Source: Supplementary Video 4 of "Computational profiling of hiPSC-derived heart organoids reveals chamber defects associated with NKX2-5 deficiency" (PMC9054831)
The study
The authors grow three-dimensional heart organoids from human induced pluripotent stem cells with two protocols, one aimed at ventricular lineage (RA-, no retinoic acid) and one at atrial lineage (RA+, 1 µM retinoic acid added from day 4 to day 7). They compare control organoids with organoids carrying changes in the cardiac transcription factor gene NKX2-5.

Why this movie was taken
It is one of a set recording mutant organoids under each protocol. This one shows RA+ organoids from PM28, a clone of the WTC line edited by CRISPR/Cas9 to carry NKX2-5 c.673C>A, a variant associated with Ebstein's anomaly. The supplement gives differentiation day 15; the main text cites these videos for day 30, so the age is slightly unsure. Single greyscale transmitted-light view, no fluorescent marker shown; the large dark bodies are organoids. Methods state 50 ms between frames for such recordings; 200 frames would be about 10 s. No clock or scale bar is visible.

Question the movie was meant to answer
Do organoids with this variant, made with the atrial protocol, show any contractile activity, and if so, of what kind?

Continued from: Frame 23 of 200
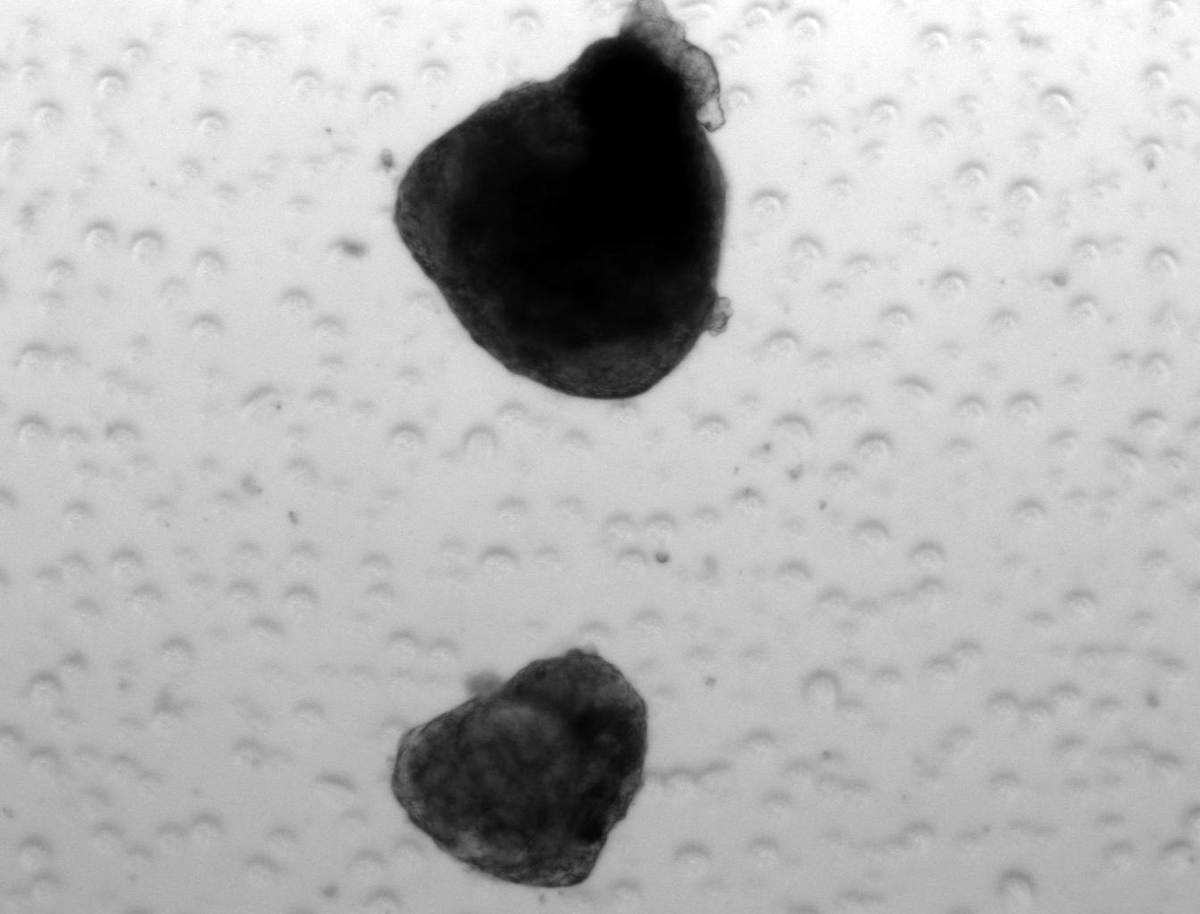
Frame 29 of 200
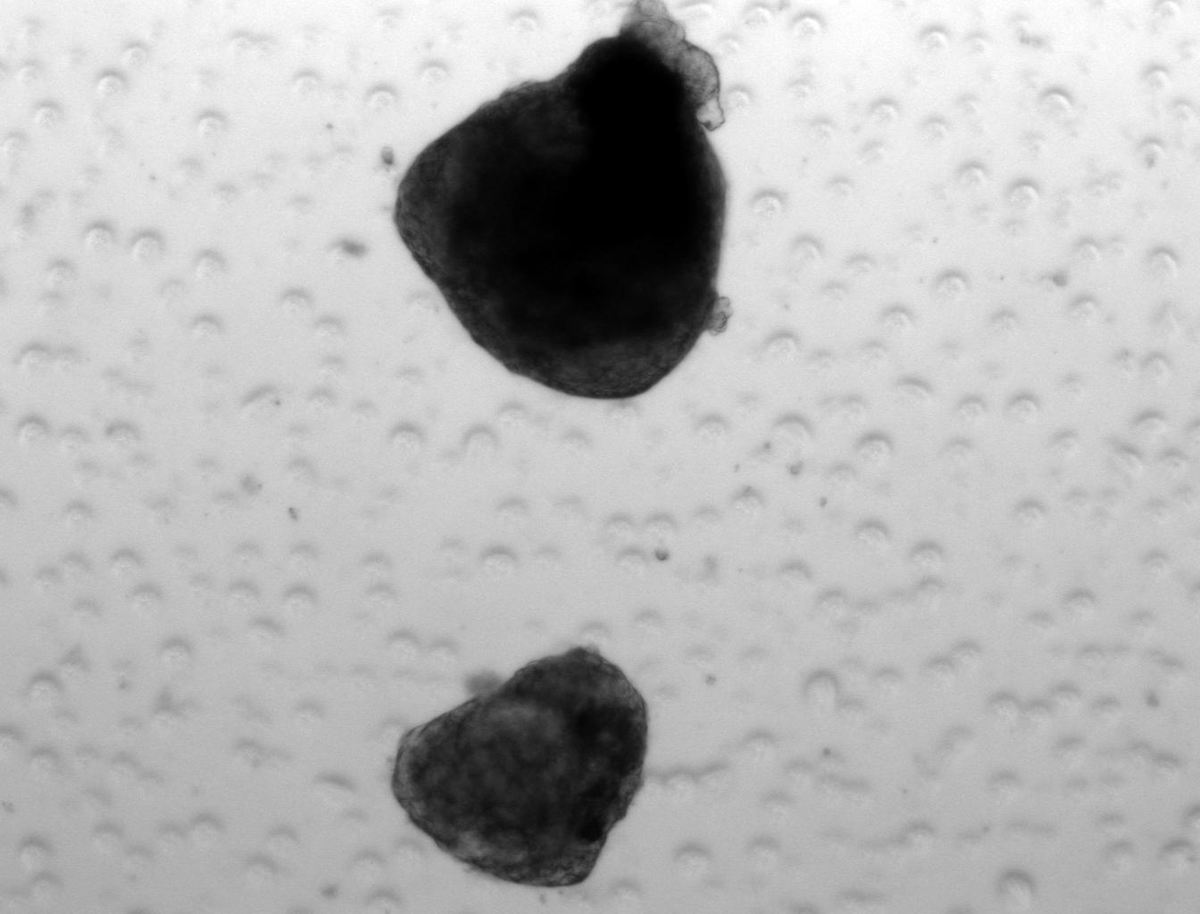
The larger organoid beats a second time in this interval and is back at rest. The outgrowths are tugged toward the body first, about 50 ms into it; the tapered end then draws in, stays in for about 100 ms and refills within the next 50 to 100 ms. The beat has the same place, order and size as the first and follows it by about 0.8 s. That supports action potentials that repeatedly start near the outgrowth side and reach the tapered end slightly later, with calcium cleared between beats.

The smaller organoid finishes relaxing within the first 50 ms or so and then stays quiet. Its last beat peaked about 150 ms before the larger one's, whereas the first pair nearly coincided, so the two tissues have separate pacemakers and the smaller one is running slightly faster. With two beats each, the rhythm looks repeatable but its regularity is not yet shown, and nothing links it to the NKX2-5 variant.

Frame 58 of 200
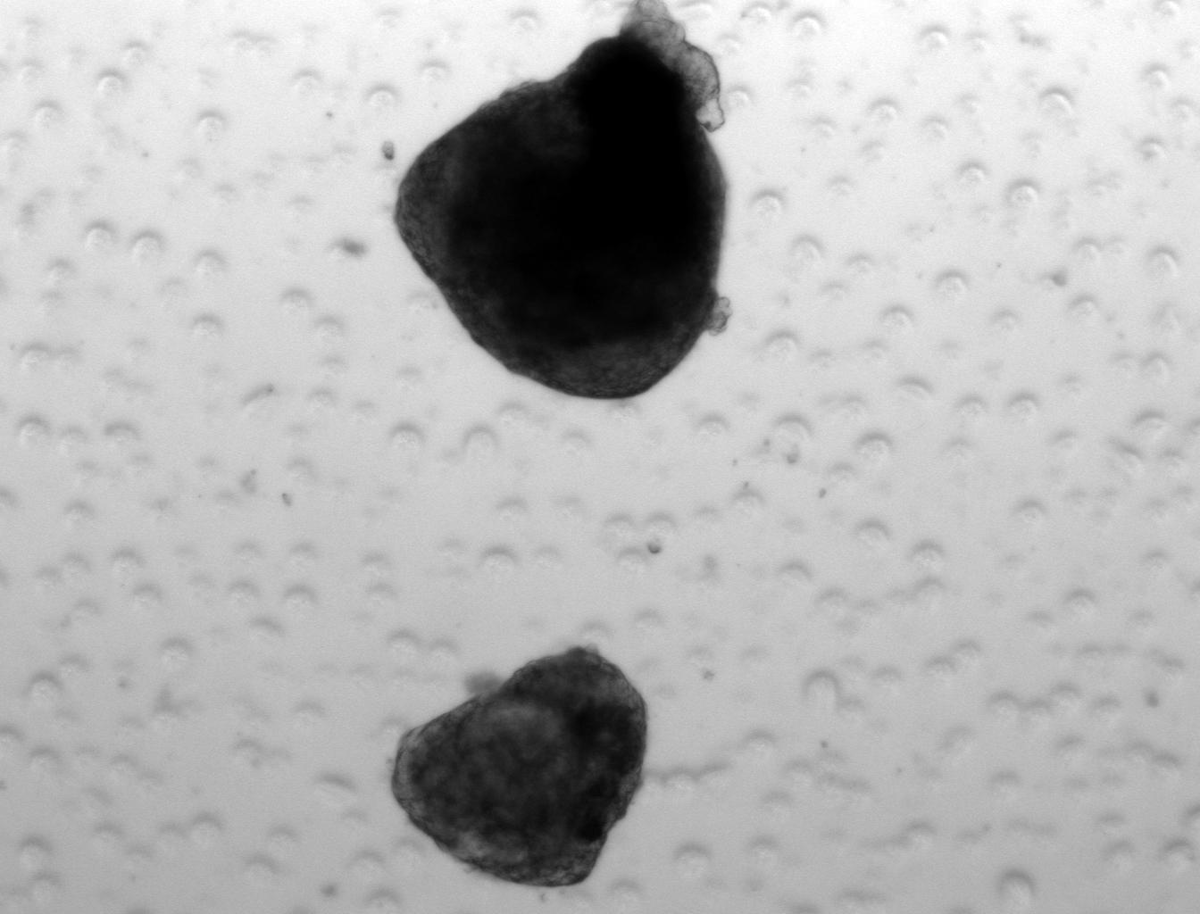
Both organoids beat twice more over these 1.45 s, each at its own pace. The larger one's tapered end draws in about 0.6 s and again about 1.35 s into the interval, each time just after the outgrowths are pulled toward the body, and it has almost refilled from the second now. With the earlier beats this gives four contractions 0.75 to 0.8 s apart, a regular rhythm of about 75 to 80 per minute. Each has a similar size and the same leading side, so one stable pacemaker region probably drives the tissue and the wave reaches the tapered end reliably.

The smaller organoid contracts about 0.3 s and 0.95 s into the interval, keeping its spacing of about 0.65 s, or roughly 92 per minute. The two tissues have slipped out of step, as independent oscillators would. Resting outlines return after each beat, so there is no sustained shortening. Loose particles drift further throughout, but their drift is not timed to either rhythm.

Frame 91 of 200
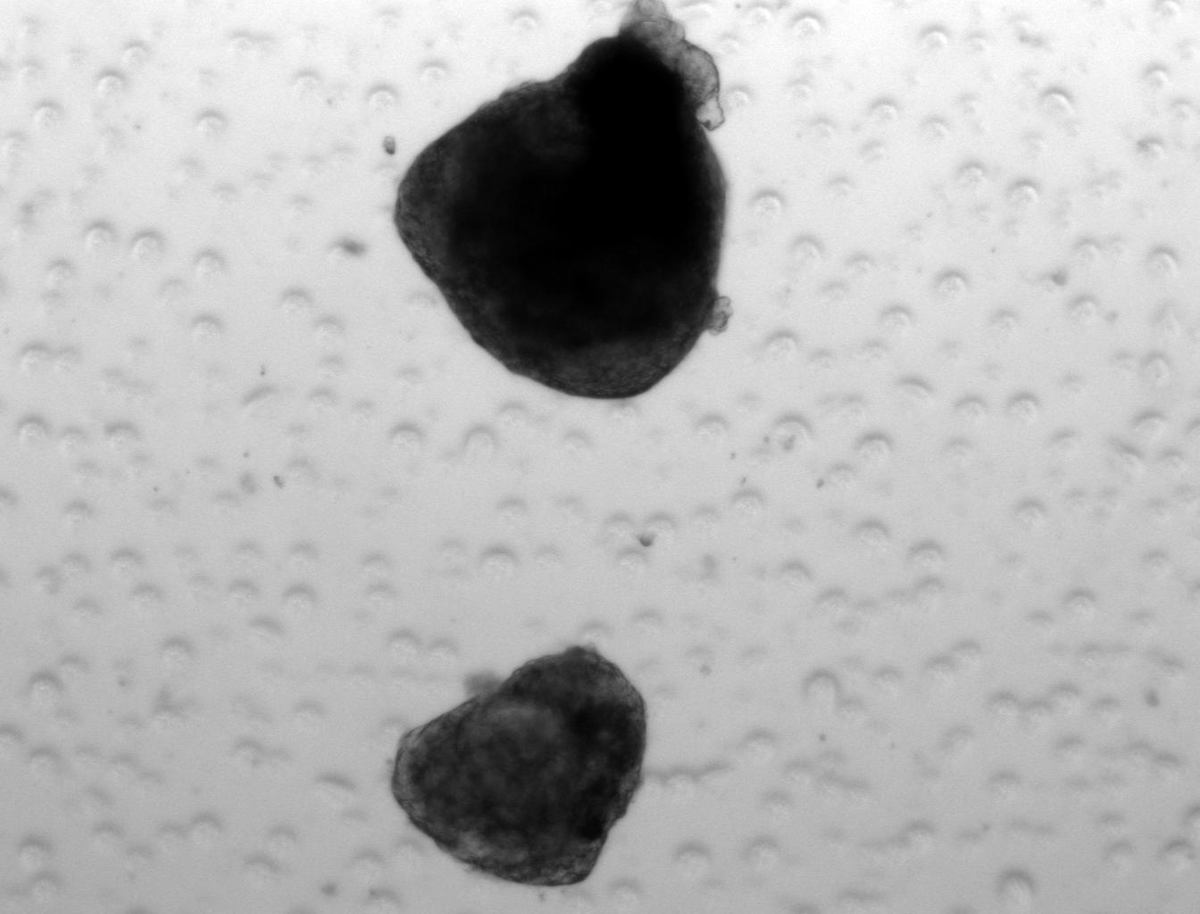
Both organoids continue to beat steadily. The larger one contracts twice in these 1.65 s, about 0.65 s and 1.45 s into the interval, with spacing still close to 0.8 s. Each time the outgrowth side moves first and the tapered end follows by about 60 ms, then refills within roughly 100 ms. The repeated order suggests that the action potential takes the same path on every beat, so cell-to-cell coupling is good enough to carry it across the tissue without visible failures.

The smaller organoid contracts three times, near 0.15, 0.75 and 1.4 s into the interval, keeping its spacing of about 0.65 s. Because its rhythm is faster it gains on the larger tissue, and its third beat falls only about 50 ms before the larger one's second. That near-coincidence arises from two independent rates and is not evidence of coupling.

Both tissues return to their resting outlines between beats, so calcium is probably cleared fully and there is no contracture. Without control organoids here, neither rate can be attributed to the NKX2-5 variant.

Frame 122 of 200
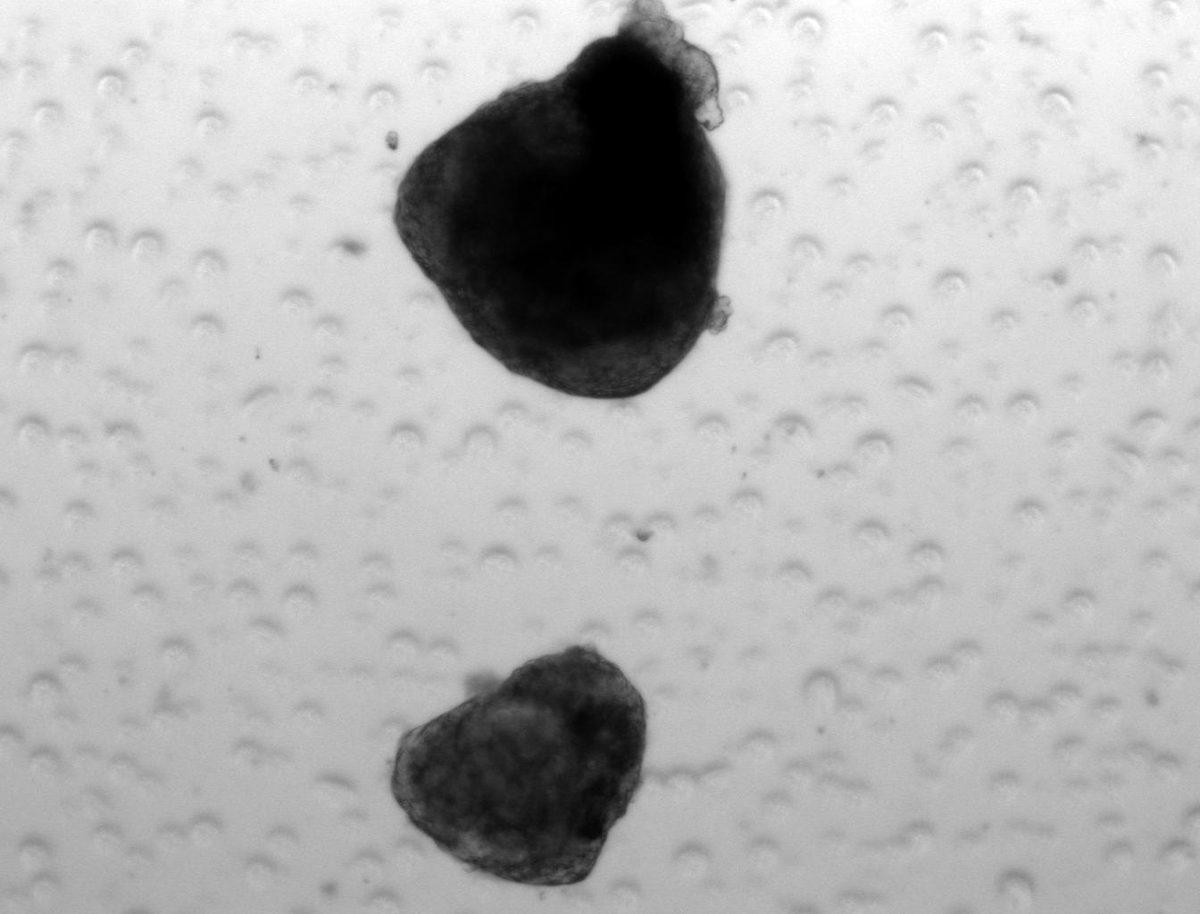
Both organoids keep beating, and the larger one slows slightly. Its tapered end draws in about 0.55 s and again about 1.45 s into these 1.55 s, and it has nearly refilled from the second beat now. The gap between these two beats is close to 0.9 s, the longest so far, against 0.75 to 0.8 s earlier. A small lengthening like this fits ordinary drift in pacemaker firing, such as slower diastolic depolarisation; cooling on the microscope is another possibility. No beat is dropped, and the outgrowth side still leads the tapered end.

The smaller organoid contracts about 0.4 s and 1.05 s into the interval and holds its spacing of 0.65 s almost exactly. As only one tissue slows, a change in the shared medium is a less obvious cause than a change inside the larger organoid.

Both return to rest between beats, which suggests that cross-bridges release fully. Nothing here separates the variant's effect from variation between organoids.

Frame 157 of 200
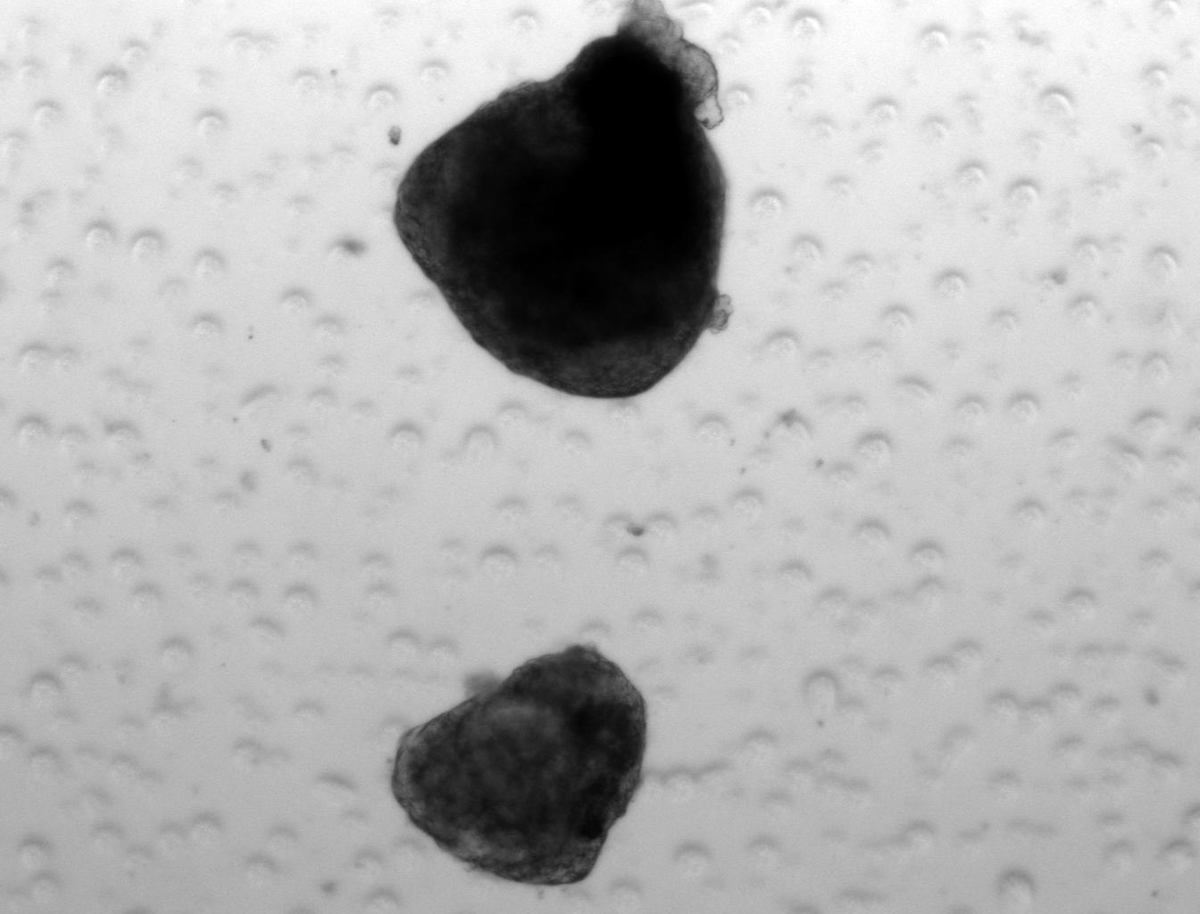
The larger organoid beats twice more in these 1.75 s and is resting after the second. Its tapered end draws in about 0.75 s and 1.6 s into the interval, each time behind the outgrowth side, and refills within about 100 to 150 ms. Spacing is now about 0.85 s, a little slower than at first, but still without a missed beat. Steady amplitude at the tapered end suggests that calcium stores refill between beats and that the same amount of muscle is recruited each time.

The smaller organoid contracts three times, about 0.15, 0.8 and 1.45 s into the interval, again 0.65 s apart. Its second beat nearly coincides with one of the larger tissue's, but the next comes about 150 ms ahead, so the two remain uncoupled and simply run at different rates. Near the first of these beats both tissues also jump together by a tiny amount, probably a bump of the dish; the beat stands apart because it reshapes the tissue locally.

Neither rate can be tied to the NKX2-5 variant from this movie alone.

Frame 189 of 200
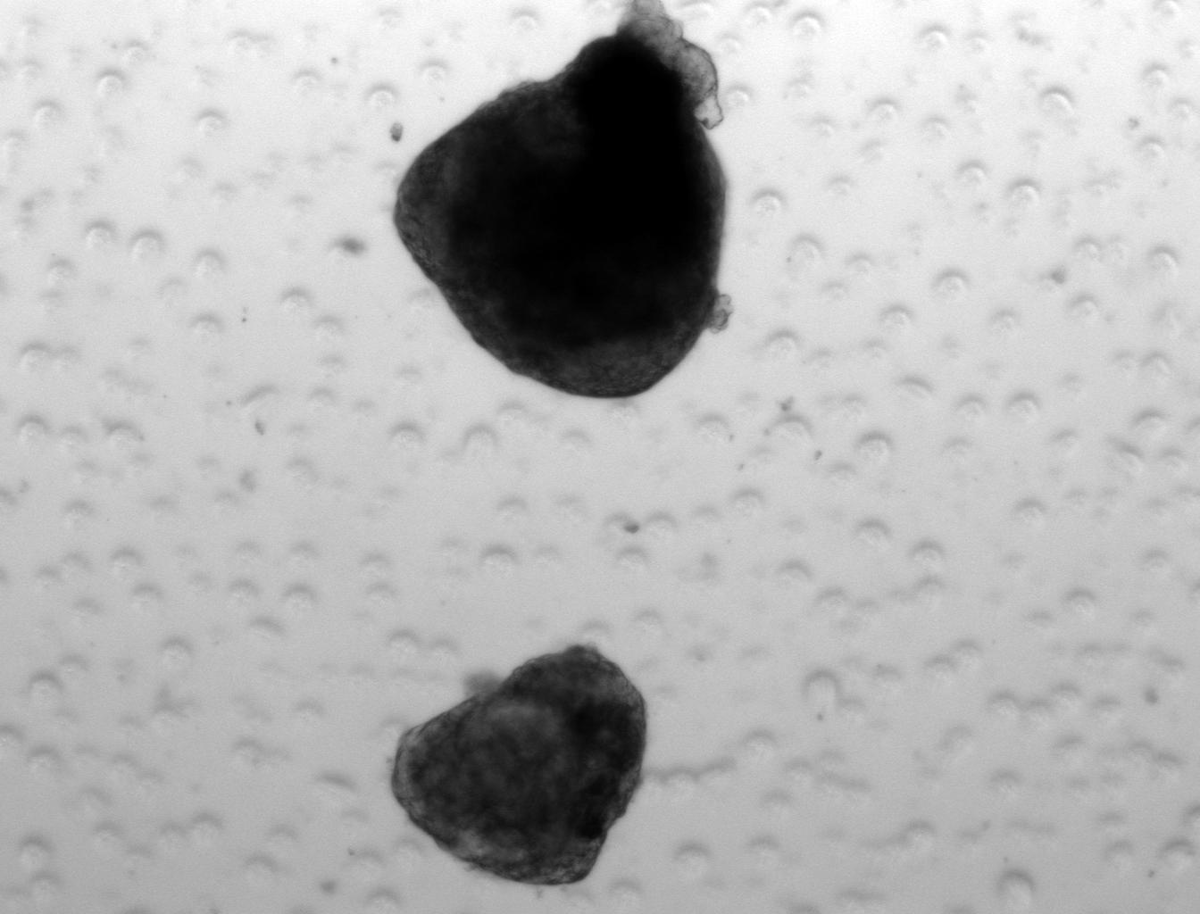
Both organoids keep their separate rhythms. The larger one beats twice in these 1.6 s, about 0.65 s and 1.45 s into the interval, at a spacing of just over 0.8 s, and its tapered end has just refilled. These pulls are at least as large as the earlier ones, so repeated beating has not weakened the contraction. The outgrowths again move before the tapered end, which fits one stable leading region rather than several competing pacemakers.

The smaller organoid contracts about 0.35 s and 1.05 s into the interval, still close to 0.65 s apart. The dense patch beside the paler region moves most each time, and the opposite border is only drawn slightly toward it, so contractile muscle is probably concentrated in that patch.

Over about 9.4 s, this supports regular, spontaneous contraction in both tissues, small in extent and strongest in one part of each. It does not show whether the NKX2-5 variant changes rate or strength, because no unedited organoid is present for comparison.

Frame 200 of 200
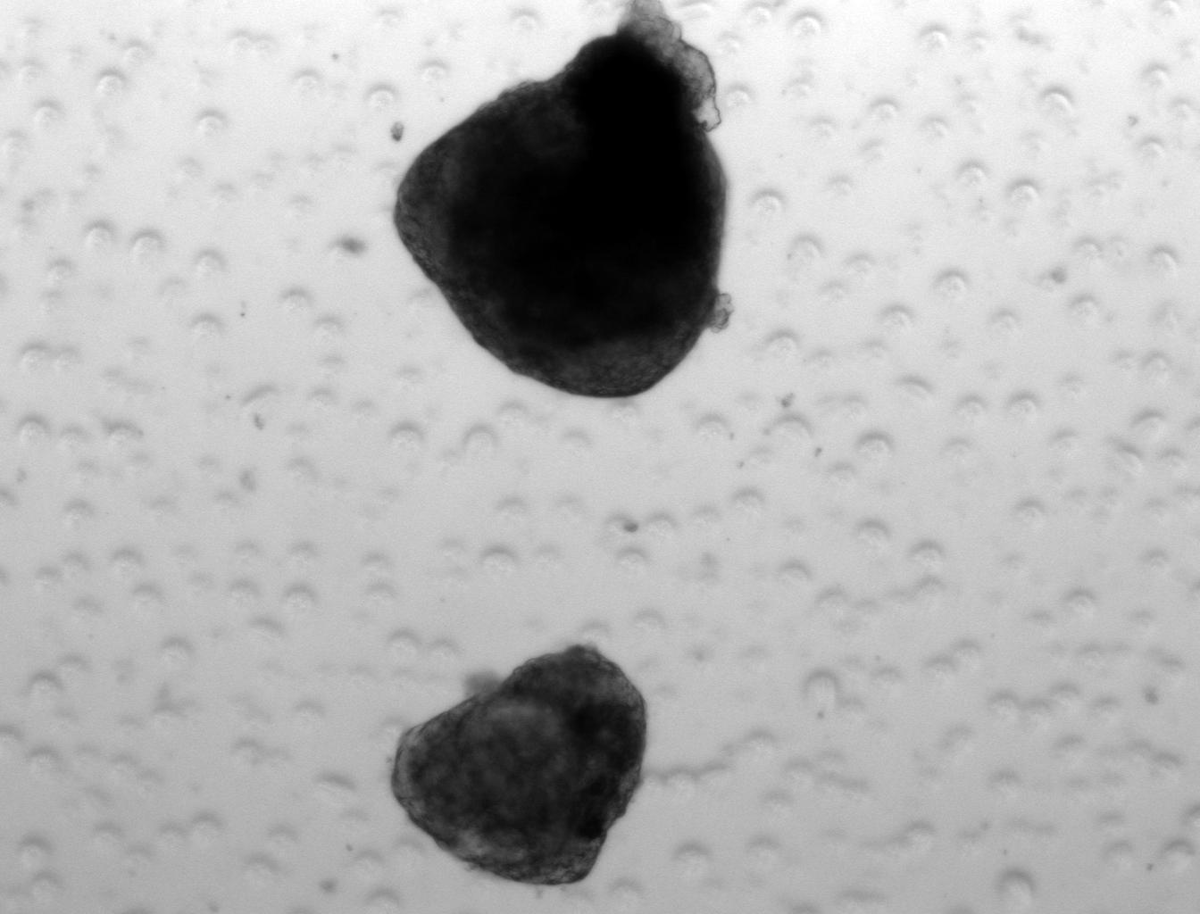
The smaller organoid beats once more about 150 ms into this last 0.55 s and relaxes within about 100 ms, and the larger one is just starting another beat as the movie ends. In the final frame the larger tissue's outgrowths jerk toward the body and its tapered end has only begun to draw in, the same order as in every earlier beat. The previous beat was about 0.75 s earlier, so the next one was due.

Over roughly 10 s, the larger tissue completes 12 contractions about 0.8 s apart and starts a thirteenth, and the smaller completes 15, about 0.65 s apart. Excitation-contraction coupling and spontaneous pacing therefore work in both variant organoids, with full relaxation between beats and no lasting contracture. The contractions are small and local at the surface: the tapered end moves by about 1% of the tissue's length. Thick core tissue, limited muscle or immature sarcomeres could each explain that. Movement alone cannot show atrial identity, and without controls the NKX2-5 variant's contribution remains open.

